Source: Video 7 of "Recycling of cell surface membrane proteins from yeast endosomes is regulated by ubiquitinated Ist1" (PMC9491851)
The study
The authors use budding yeast (Saccharomyces cerevisiae) to study how nutrient transporters move between the cell surface and internal compartments, and which proteins take part.

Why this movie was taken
It films a transporter together with Ist1, an ESCRT-III-associated protein, in the same living cells. Mup1-GFP (green) reports the methionine transporter; Ist1-mCherry (magenta) reports Ist1. Columns from left to right are Mup1, Ist1 and merged. The upper row shows two touching cells; the lower row appears to be an enlarged view of part of a cell edge, but which part is not stated. The printed label starts at "Pre Met" (before methionine) and ends at "490 sec Chase" (chase meaning medium without methionine). The paper says its methionine pulses were under 1 min; the dose and frame interval for this movie are not stated. Playback is 4 frames per second. The strain background is not stated, and no scale bar is visible.

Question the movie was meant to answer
Where are Mup1 and Ist1 relative to each other and to the cell edge before methionine and during the chase, and how do any spots of either move?

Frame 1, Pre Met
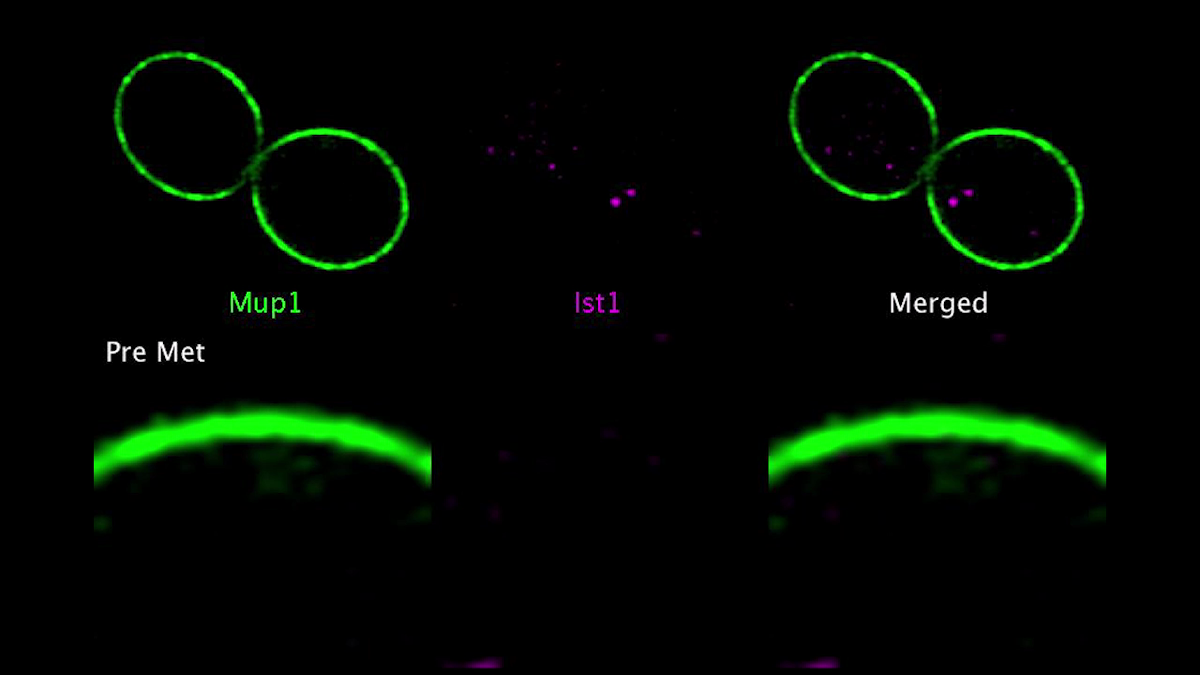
These budding yeast are starved of methionine, so they hold their methionine permease, Mup1, at the cell surface, ready to import the amino acid. From other work, methionine transport shifts Mup1's conformation and exposes it to the ubiquitin ligase Rsp5 and its adaptor Art1; the tagged permease is then endocytosed. In endosomes it can be sorted by ESCRT complexes into internal vesicles bound for degradation in the vacuole, or return to the surface. Ist1 binds ESCRT-III and modulates the ATPase Vps4, so its spots probably mark endosomes where such sorting decisions are made. A brief methionine pulse followed by a methionine-free chase asks where internalised Mup1 goes, and whether it meets Ist1 on the way.

Before the pulse, the two proteins occupy separate places. Mup1 forms a nearly continuous rim around both cells, weaker where they touch, with almost none inside; the enlarged edge shows only faint patches beneath the membrane, perhaps a little basal internal Mup1 or out-of-focus surface signal. Ist1 sits in discrete cytoplasmic spots, two bright ones in one cell and several small, dim ones in the other, with no clear Mup1 on them. So Ist1-bearing compartments already exist but carry little detectable Mup1 cargo.

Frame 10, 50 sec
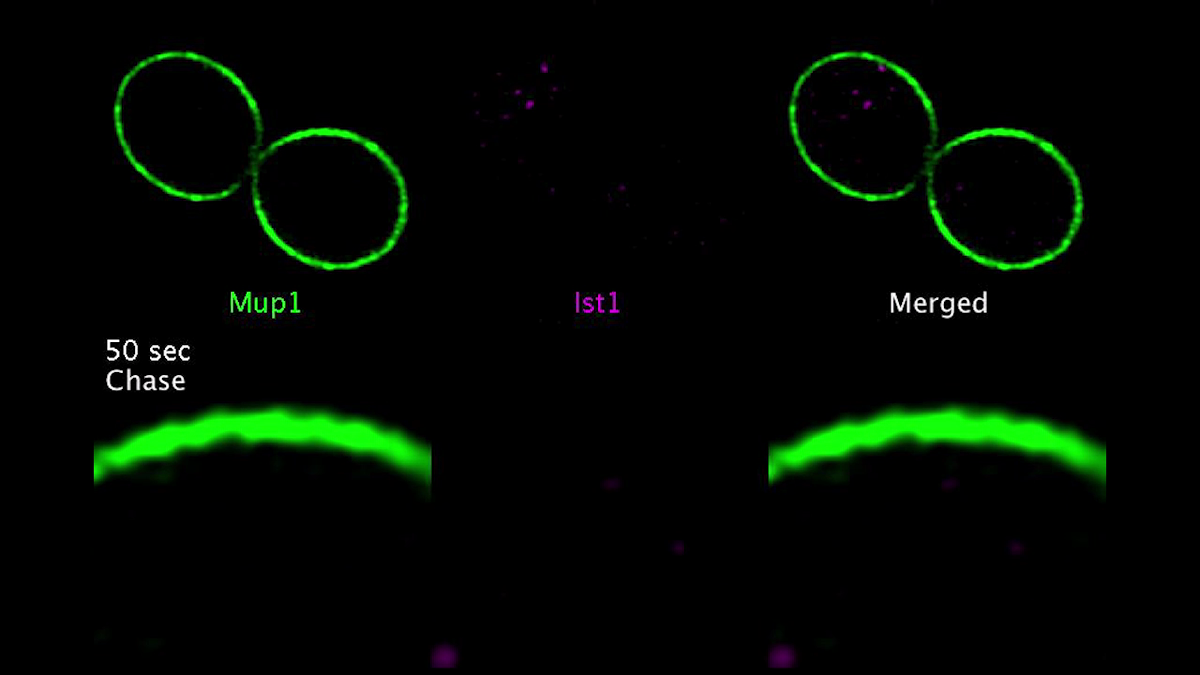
Within the first 50 seconds of the chase, small amounts of Mup1 show up inside the cells, mostly in the one that held the two brightest Ist1 spots before the pulse, and some of it meets Ist1. At 10 seconds a faint Mup1 spot just under the membrane partly overlaps an Ist1 spot. At 20 seconds another touches Ist1 beneath the membrane far from the neighbour, and at 30 seconds dim Mup1 spots lie by Ist1 in the same region. At 40 seconds a clearer one, deeper in the cytoplasm on the side facing the neighbour, sits against one side of a bright Ist1 spot. These are probably endosomes receiving newly internalised permease, though basal traffic could look the same.

None can be followed to a destination, and by 50 seconds Mup1 is again almost only at the rim, which has not visibly dimmed. The internal pool is therefore tiny beside the surface pool. Ist1 spots change position and number in every view. Mobile endosomes crossing the focal plane could do this, but so could coat turnover: in other work, ESCRT-III assemblies on yeast endosomes last only 3 to 45 seconds (PMC5665648).

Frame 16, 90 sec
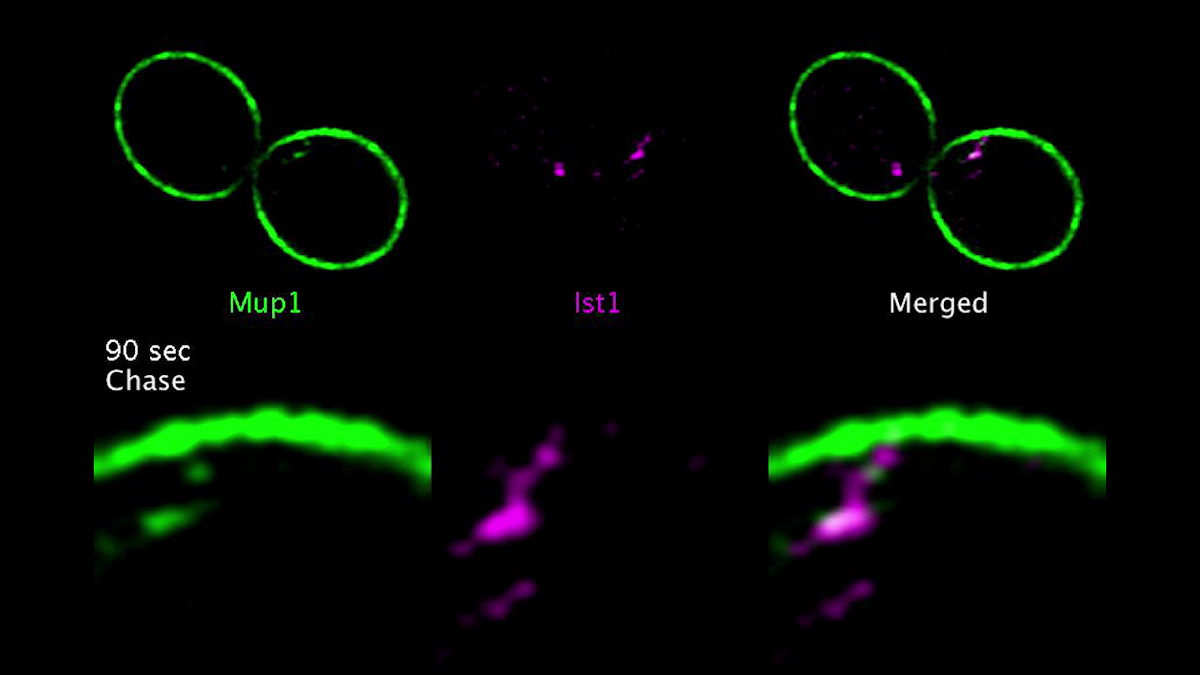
Internalised Mup1 is now accumulating on Ist1-bearing compartments just beneath the plasma membrane, probably endosomes where permease is being sorted. The enlarged edge belongs to the cell where Mup1 met Ist1 during the first 40 seconds. There, faint Mup1 spots at 60 seconds give way at 70 seconds to a distinct one partly overlapping Ist1. At 80 seconds Ist1 is a compact spot with only weak Mup1 beside it. By 90 seconds an elongated Mup1 structure overlaps strongly with bright Ist1, and a smaller Mup1 spot lies beside a string of Ist1 reaching toward the membrane. The other cell has a clear Mup1–Ist1 pair near the contact at 80 seconds, gone by 90.

The string could be a tubular or clustered endosome, though movement during image capture could stretch one too. With ten seconds between views, no spot can be tracked, so Mup1 could be arriving from the surface or returning to it. The rim has not visibly dimmed, so most permease remains at the surface.

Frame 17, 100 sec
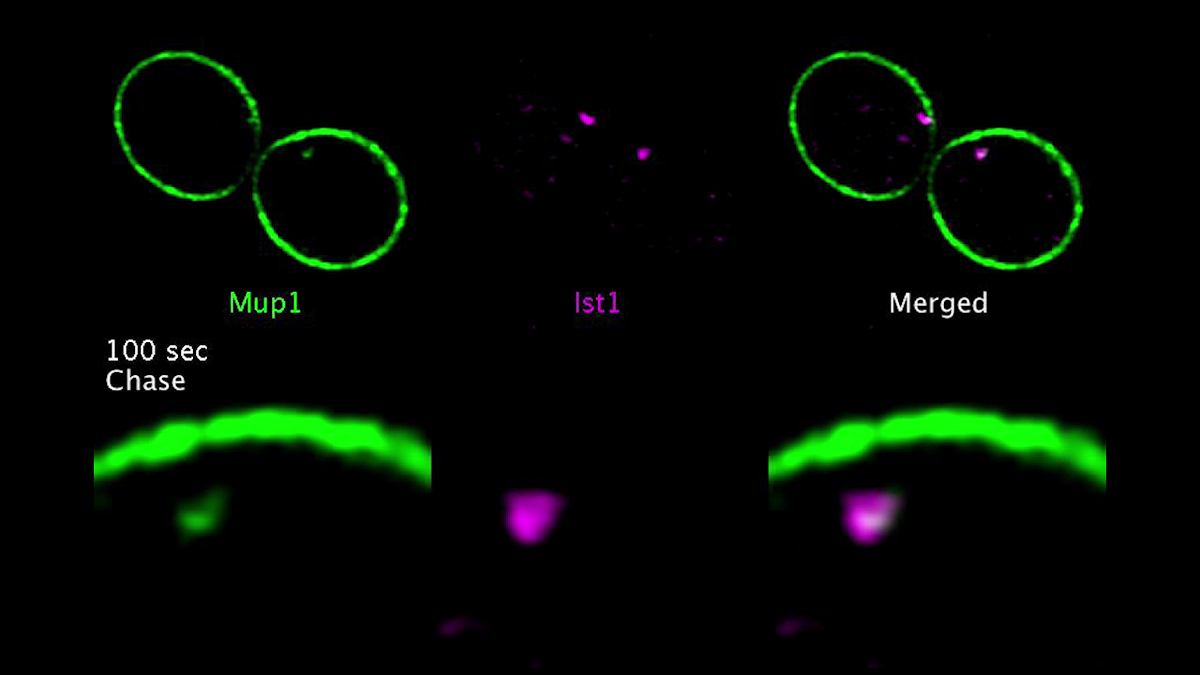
Mup1 remains with Ist1 just under the membrane of the enlarged cell, so this internalised permease probably still sits on an Ist1-bearing endosome. The Ist1 string that reached toward the membrane is gone, leaving one compact body at nearly the same depth. Mup1 overlaps part of it and is brightest toward one side, which could reflect cargo concentrated in a subdomain, or a shift of the endosome between the two colour exposures. The string may have retracted, detached or left the focal plane. The smaller Mup1 spot near it has also vanished, but its delivery to the surface was not seen.

In the other cell, a bright Ist1 spot now lies against the plasma membrane near the cell contact, where a small Mup1 bulge projects inward from the rim. This could be an endosome close to the surface, receiving or returning permease, but the rim's own signal makes their overlap hard to judge. The surface pool has not visibly changed.

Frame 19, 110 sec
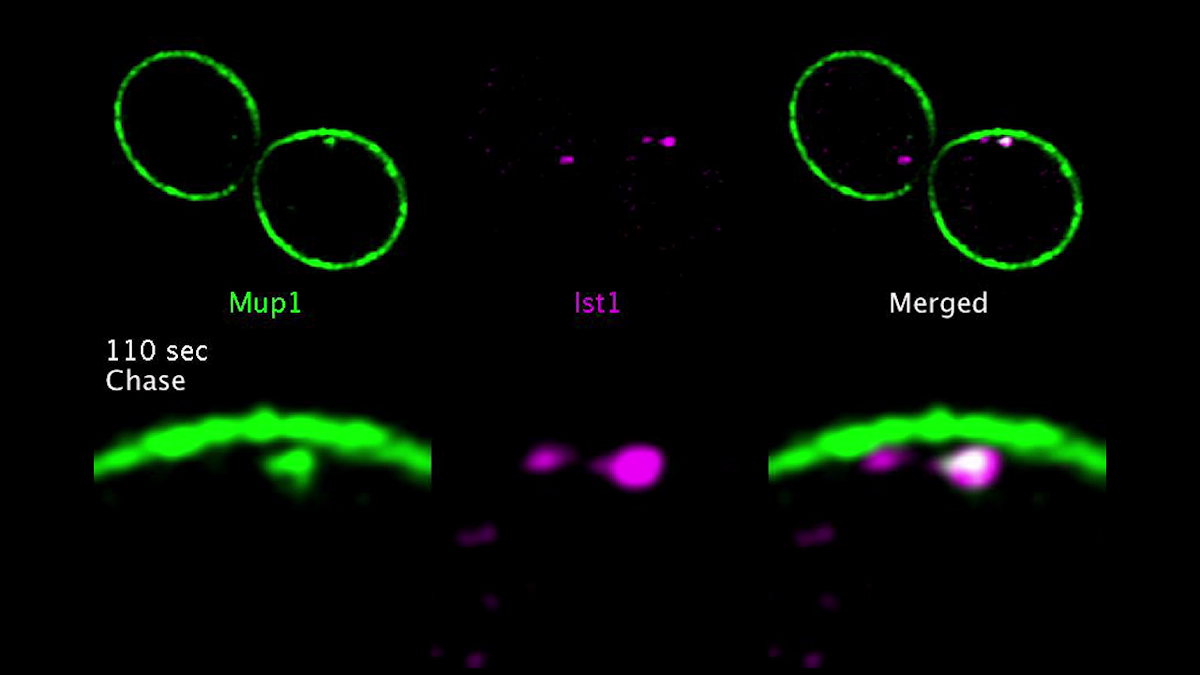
The Mup1-carrying, Ist1-positive compartment in the enlarged cell now appears to be at the plasma membrane. At 100 seconds the paired spot lay clearly below the rim; now a brighter Mup1 spot touches the rim's inner face and overlaps strongly with a large, bright Ist1 body. If it is the same endosome, it moved outward and along the cortex by roughly a sixth of the cell's width in ten seconds. That fits permease being carried back toward the surface, but a different endosome entering focus, or one loading at the membrane, would look similar. The Mup1 spot is still distinct, so delivery has not been seen.

A smaller Ist1 spot also lies against the rim nearby, without a separate Mup1 spot, so Ist1 can be near the surface with little detectable cargo.

In the neighbouring cell, the inward Mup1 bulge and adjacent Ist1 spot have gone. Another Ist1 spot lies elsewhere near the contact, apart from a faint internal Mup1 spot. This could be fusion, retreat or loss of focus.

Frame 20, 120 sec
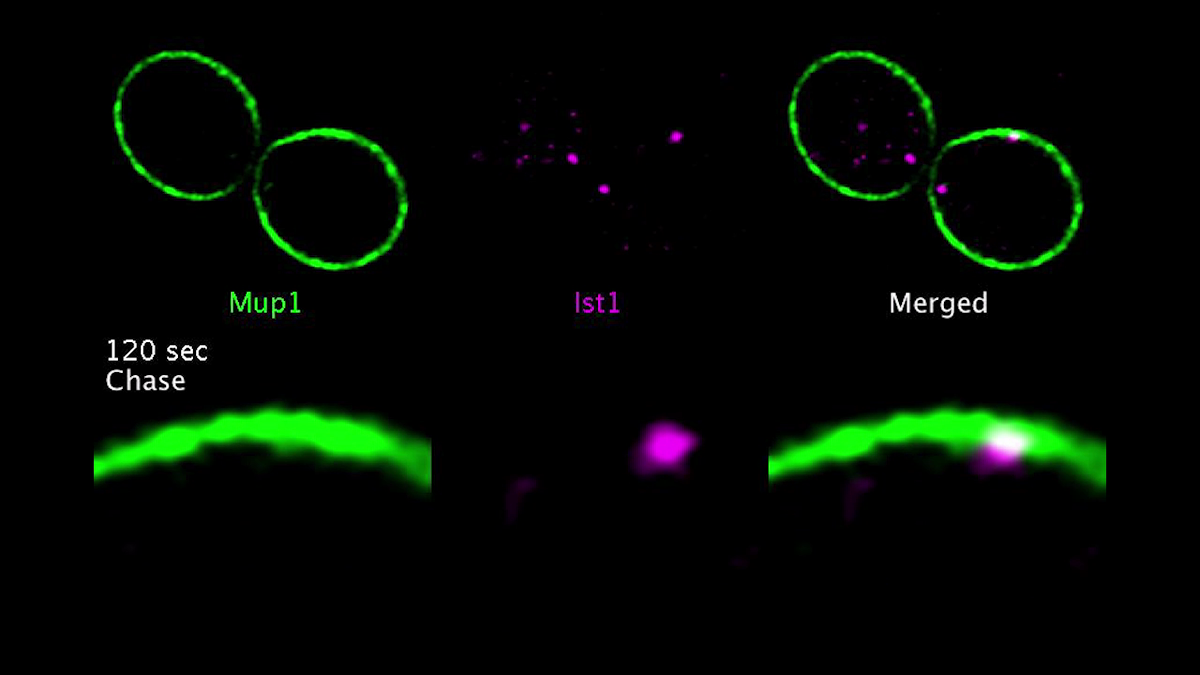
The Mup1-carrying, Ist1-positive compartment in the enlarged cell now lies flush with the plasma membrane signal, as expected if it is returning permease to the surface. At 110 seconds Mup1 formed a distinct spot on the rim's inner face; now that spot is gone and the inner edge there is nearly smooth. The rim at this site is still about a fifth brighter than usual, over a slightly wider stretch, carrying roughly half the spot's earlier excess. This could be a flattened spot docked at the membrane or permease beginning to spread within it, and the clipped rim signal hides finer detail.

Ist1 persists as a bright, slightly smaller body, shifted outward and a little along the cortex so that its outer part overlaps the rim. This makes departure of the whole endosome from focus less likely, but docking is not distinguishable from fusion.

The smaller Ist1 spot beside it has disappeared. Elsewhere in this cell, a new Ist1 spot lies just inside the membrane near the contact, touching a faint Mup1 streak, so another endosome probably carries some cargo. The neighbour shows more Ist1 spots, with very little Mup1.

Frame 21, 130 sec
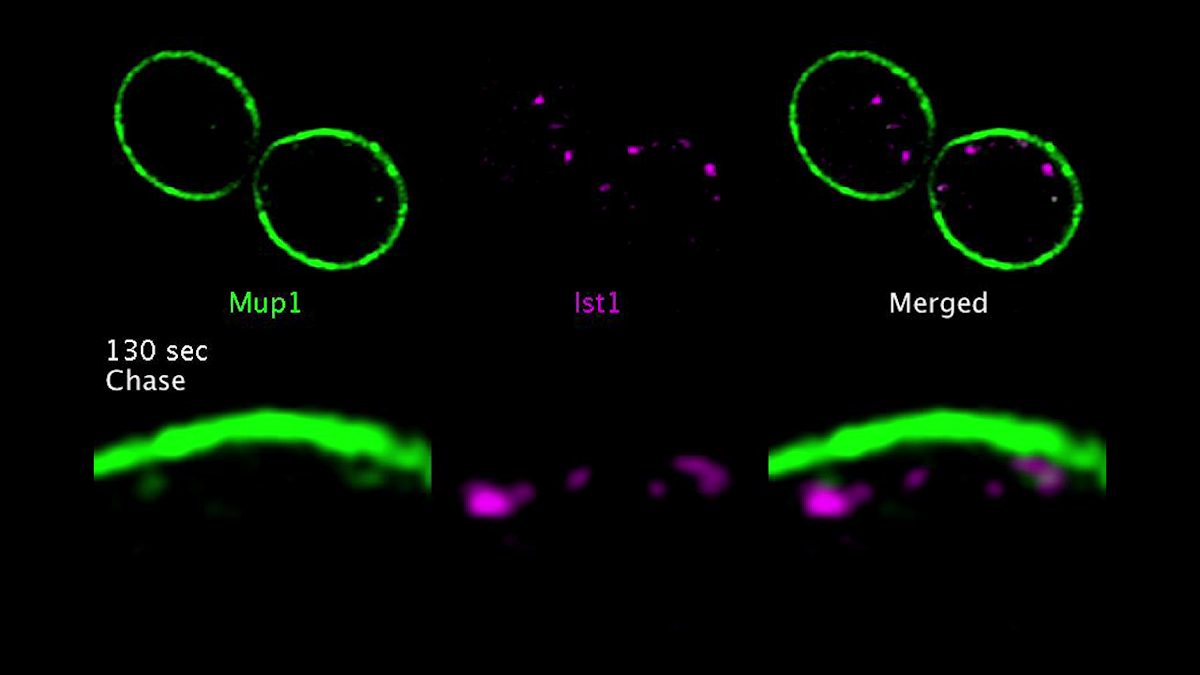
The bright Ist1 body has left the membrane of the enlarged cell ten seconds after its Mup1 signal merged with the rim, so its contact there was brief. The extra Mup1 in the rim at that site has gone too, so the permease has either spread into the surface pool or left with the endosome. A dim, curved Ist1 structure with a faint Mup1 patch now lies just beneath the rim, close to the old site. It could be what remains of that endosome after it gave up cargo or fragmented, or a different one entering focus. The persistent Mup1 patch means complete delivery cannot be assumed, and fusion remains unproven.

More Ist1 compartments now line this stretch of cortex. The brightest, toward the cell contact, has only weak Mup1 on its membrane-facing side, and two smaller ones have no clear Mup1. Farther around the same cell, a small Mup1 spot inside the rim coincides with a small Ist1 spot, while a brighter Ist1 spot nearby carries little. Ist1 brightness therefore does not predict cargo load. The neighbour has one faint Mup1 spot beside dim Ist1, and surface Mup1 remains high in both cells.

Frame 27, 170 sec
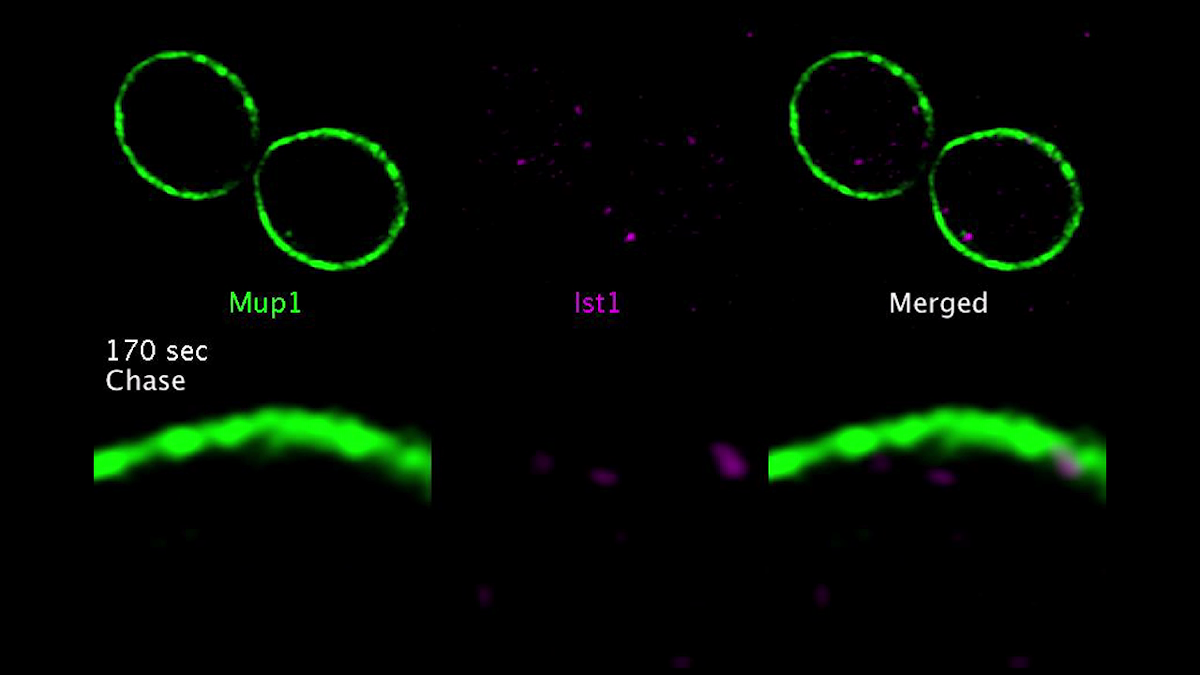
Internalised Mup1 briefly reappears on Ist1-bearing endosomes under the enlarged membrane, then is lost from this cortex, but this cannot be read simply as return to the surface because the focal plane is sliding through the cells. At 140 seconds two Ist1 bodies both carry Mup1, one close against the rim. By 150 seconds both Mup1 spots are gone. One Ist1 spot touches the membrane while others lie deeper without cargo, and through 170 seconds the Ist1 remaining here has no separate Mup1. Delivery, inward sorting or the focal slide could each clear it. No Mup1 builds up in a vacuole-like compartment, though a tiny amount there could be too dilute to see.

Loss is not uniform. In the neighbour, a Mup1 spot stays in about the same place beside Ist1 from 130 to 150 seconds, then fades. At 170 seconds a new Mup1 spot abuts bright Ist1 on the enlarged cell's opposite side.

The neighbour's outline has shrunk by about 3% since the chase began and its rim has grown steadily more uneven, so the beading probably reflects the changing plane rather than permease gathering into patches. The total rim signal is steady. Ist1 is dimmer at 170 seconds, and specks outside the cells make its faintest spots unreliable.

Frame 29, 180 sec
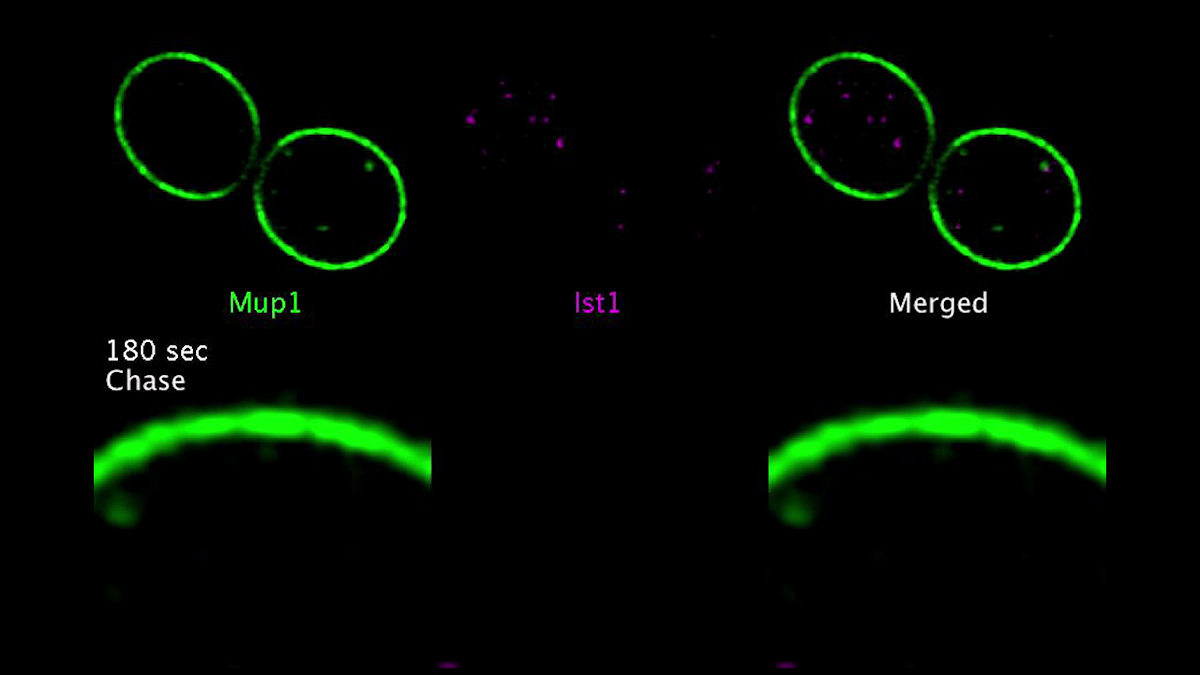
More internal Mup1 is now in view in the enlarged cell, but the imaging plane has changed at the same moment: both rims turn smooth and the neighbour's outline widens again. These spots may therefore have been present out of view rather than newly internalised, and they show that the apparent clearance by 170 seconds did not use up the internal pool.

Several Mup1 spots are visible together, and they differ in Ist1. The one opposite the cell contact partly overlaps an Ist1 spot, and a fainter one near the contact lies beside another. A spot just under the membrane, also visible in the enlarged view, and one deeper in the cytoplasm have no detectable Ist1. These could be newly formed endocytic carriers, endosomes that have not recruited or have lost Ist1, or compartments with Ist1 below detection; if the plane was moving between the two colour exposures, a partner could also have been missed.

The Mup1–Ist1 pair seen ten seconds ago is gone, and a dim Ist1 spot near its site lacks Mup1, but with the plane changed this says nothing about cargo delivery. The neighbour shows the reverse: many Ist1 spots, no clear internal Mup1.

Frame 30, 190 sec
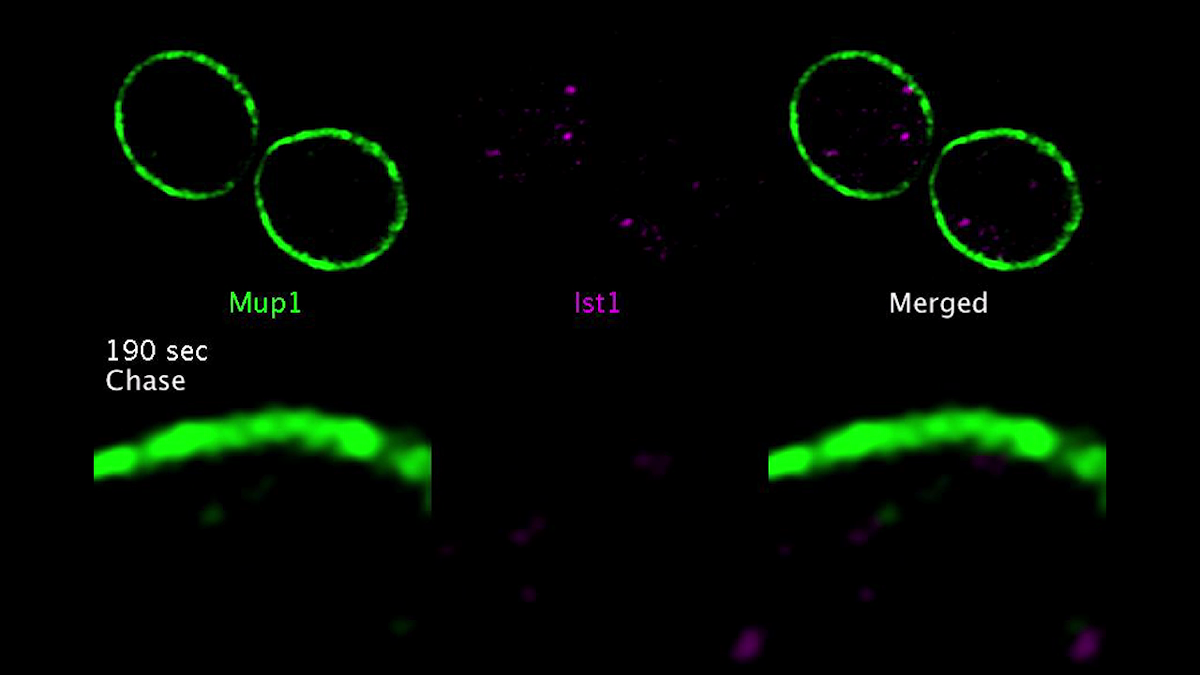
The imaging plane has slipped back to about where it was at 160–170 seconds, and the enlarged cell's brighter internal Mup1 spots have gone from view with it, including the two without Ist1. Their loss is therefore no evidence that these carriers were short-lived, had moved, or had delivered permease.

Near the magnified membrane, a faint Mup1 spot now lies beside a small Ist1 structure. It sits farther along the cortex than the Ist1-free spot of ten seconds ago and, with the plane changed, is probably a different compartment. Deeper, a brighter Ist1 spot has only a trace of Mup1 at its edge, while a faint Ist1 patch just under the rim has no separate cargo. On the opposite side, Ist1 spots cluster, and one at the rim meets a small inward Mup1 bulge.

In the neighbour, one Ist1 spot coincides with faint Mup1, and another touches the membrane near the contact without a distinct Mup1 spot.

At this plane, then, Ist1 compartments are plentiful but carry little Mup1. The rim is patchy again, as at 170 seconds, so bright patches there reflect the plane and cannot be read as newly returned permease.

